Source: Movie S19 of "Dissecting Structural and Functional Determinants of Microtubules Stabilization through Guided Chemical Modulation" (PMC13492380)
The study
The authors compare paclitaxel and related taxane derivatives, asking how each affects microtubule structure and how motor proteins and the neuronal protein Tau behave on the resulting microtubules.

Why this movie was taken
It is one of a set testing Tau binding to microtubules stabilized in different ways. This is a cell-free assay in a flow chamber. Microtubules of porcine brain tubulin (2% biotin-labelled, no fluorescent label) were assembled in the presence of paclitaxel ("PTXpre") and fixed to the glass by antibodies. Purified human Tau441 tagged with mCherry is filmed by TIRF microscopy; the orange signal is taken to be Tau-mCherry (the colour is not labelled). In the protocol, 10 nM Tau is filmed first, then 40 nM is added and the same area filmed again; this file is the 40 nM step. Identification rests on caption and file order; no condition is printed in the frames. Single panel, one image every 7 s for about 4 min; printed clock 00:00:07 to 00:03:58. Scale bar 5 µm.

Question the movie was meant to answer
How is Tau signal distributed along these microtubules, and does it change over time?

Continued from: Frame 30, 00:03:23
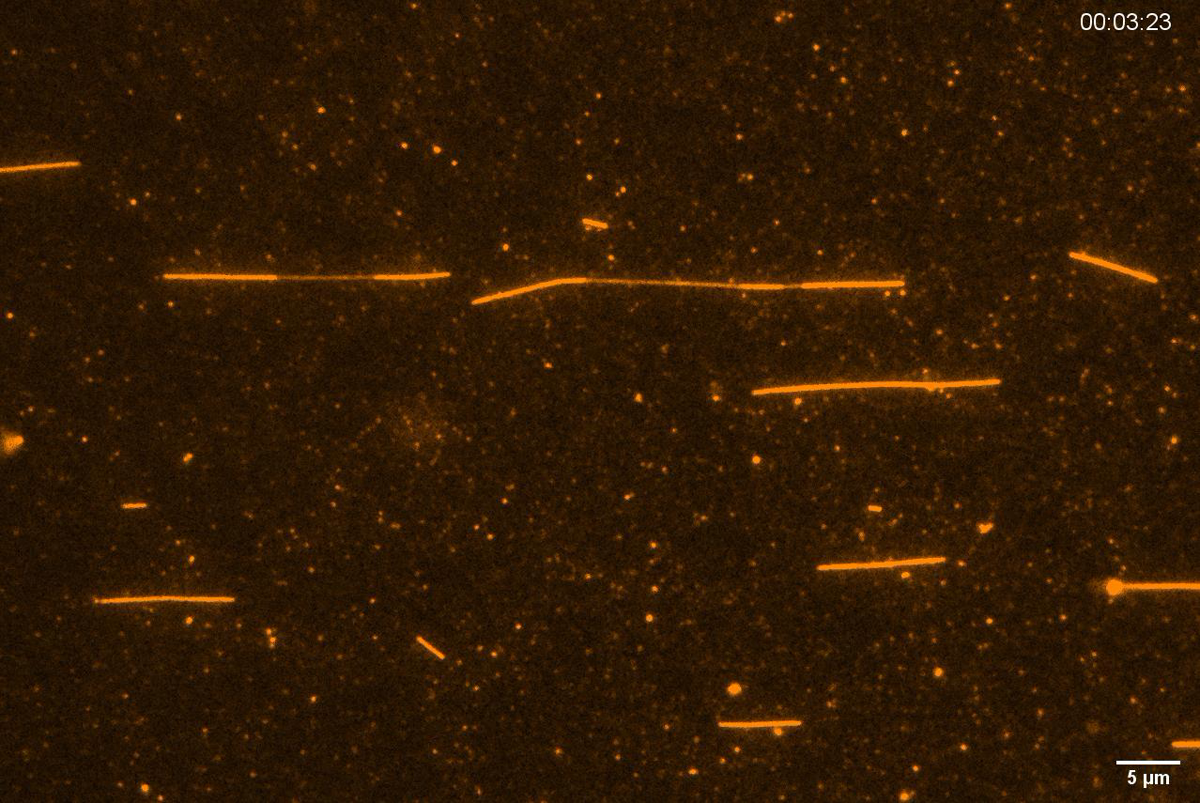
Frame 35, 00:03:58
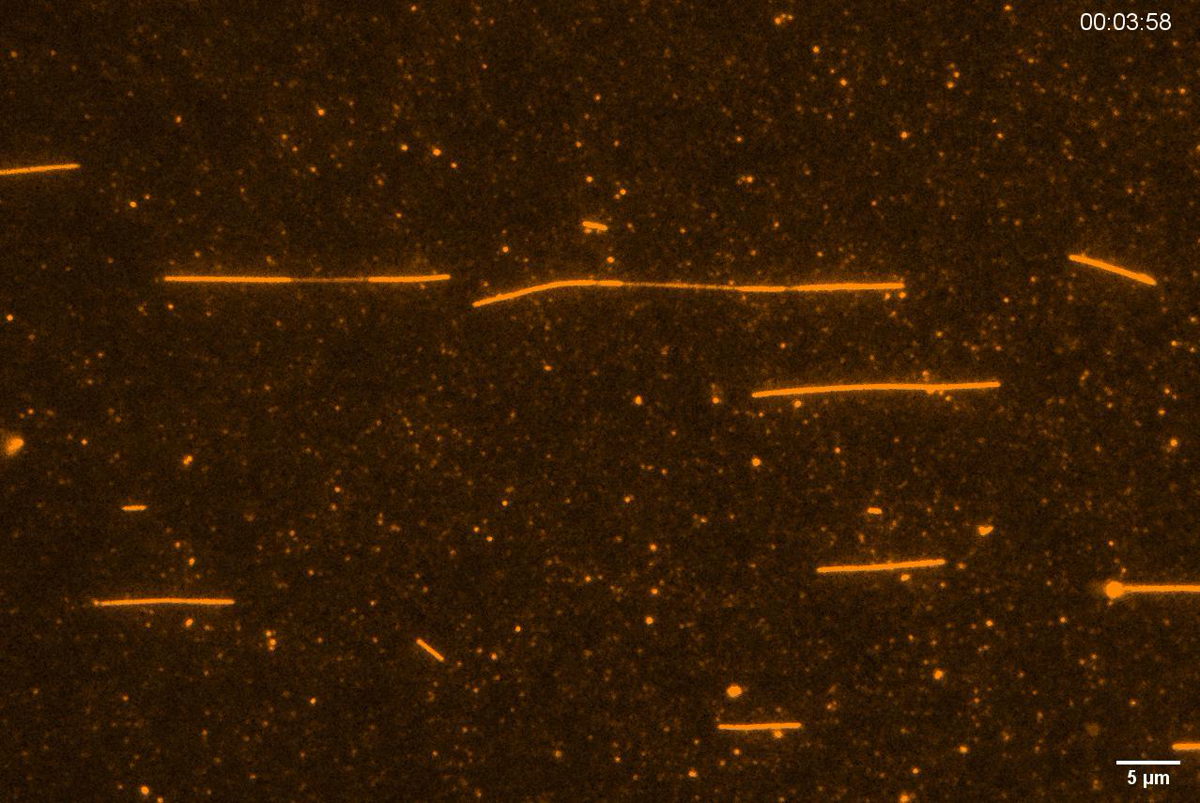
Tau gets past the slow edge at the bend by nucleating ahead of it. At 3:30 a small dense spot appears about 1 µm beyond that edge, with thin layer between them; by 3:44 it is nearly 1 µm long. By 3:58 only a narrow notch, near the resolution limit, separates it from the old patch, and the outer boundary of dense Tau has shifted nearly 3 µm in 35 s. The new patch grows mostly away from the old one, at roughly 45 nm/s, while the old edge gains about 20 nm/s. The lattice past the bend therefore supports fast assembly, so whatever held Tau back was probably local to the old edge or the stretch just ahead of it. The old patch may have favoured nucleation there, but chance or a local defect could explain the position. My claim that unfilled interiors depend on existing edges was too strict.

On the left long microtubule, edge growth continues at roughly 30 nm/s from the left but under 15 nm/s from the right, leaving about 6 µm of thin layer. The narrow gap on the bent microtubule remains open at about 1.3 µm, as the end patch slows to about 10 nm/s.

Fully covered microtubules look unchanged, although their clipped signal would hide further loading. Over the movie, Tau went from sparse clusters to near-complete dense coverage, still incomplete only where nuclei were few.

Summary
Tau-mCherry changes from a thin, weakly bound layer to a dense, envelope-like state by nucleation and edge growth. At 0:07 almost no Tau is visible on microtubules. By 0:21 a thin layer and compact clusters outline them while the solution glow rises, so Tau is arriving and binding, with a small contribution from focus. The thin layer keeps gaining Tau for roughly the first 1.5 to 2 min and stays near that level to the end. From 0:35 most clusters lengthen into sharp-edged patches, which fuse from about 1:03; a few clusters never lengthen and are simply overrun. Freely moving edges advance at very roughly 20–55 nm/s, with pauses, and some stay fast late, so free Tau is probably not exhausted. Microtubules with many nuclei are almost covered by 1:38, and their last visible gaps have closed by 2:48. The two long microtubules fill slowly because they began with few nuclei; by 3:58 their main gaps still measure roughly 6 and 9 µm. Bound Tau probably helps more Tau bind beside it, possibly by compacting the lattice, as shown in other reconstitutions. Spots on the glass do not elongate, so focus cannot explain patch growth.

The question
The movie answers this clearly for visible distribution and change, but only partly for mechanism, and probably not for paclitaxel. Tau is not evenly distributed: dense patches are separated by a thinner layer, and coverage depends strongly on the number of starting clusters. It changes over minutes, from scattered clusters (0:21) through extended patches (1:38) to full coverage of most microtubules, with long gaps on two (2:48, 3:58).

The labelled condition is doubtful. A companion film of the same microtubules opens with Tau already on them and with the gaps left here, which then fill, so this is most likely the first, 10 nM step. The paper's files match their contents only if they were numbered alphabetically; then this is 10 nM Tau on microtubules stabilised with compound 1b. The film which that order makes the 40 nM paclitaxel ("PTXpre") one starts with a few short patches and still shows only scattered patches at 3:58. If so, these microtubules favour dense Tau more than paclitaxel-assembled ones do, even at a lower dose. That rests on inferred identities and one field each. Unlabelled tubulin and the clipped signal of dense patches leave molecular density open.

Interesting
First, several microtubules shorten as Tau covers them, by about 5% on the left long one (roughly 23.8 to 22.6 µm), with ends moving inward relative to glass spots that keep their spacing. On the medium-length one, most of the loss happens while it is being covered. Compaction from about 42 to 41 Å per monomer (PMC11471893) would give only about 2.5%, so loss of tubulin from tips or misjudged dim ends probably contributes. The shortening is fairly certain; its cause is not. Speckle-labelled tubulin would separate uniform shrinkage from tip loss.

Second, a new patch nucleates about 1 µm beyond the slow edge at the bend (3:30) and has nearly joined it by 3:58, growing outward at roughly 45 nm/s. A local barrier may be bypassed, or strain may promote nucleation ahead. The event is clear; the cause is a guess from one case. Repeated trials on deliberately bent microtubules, with defects mapped, would test it.

Third, nucleus density differs greatly between microtubules sharing one solution, suggesting differences in lattice structure or defects. The difference is clear; its cause is uncertain. Washing Tau off and re-adding it would show whether nuclei recur at the same sites, and cryo-EM could compare lattices.

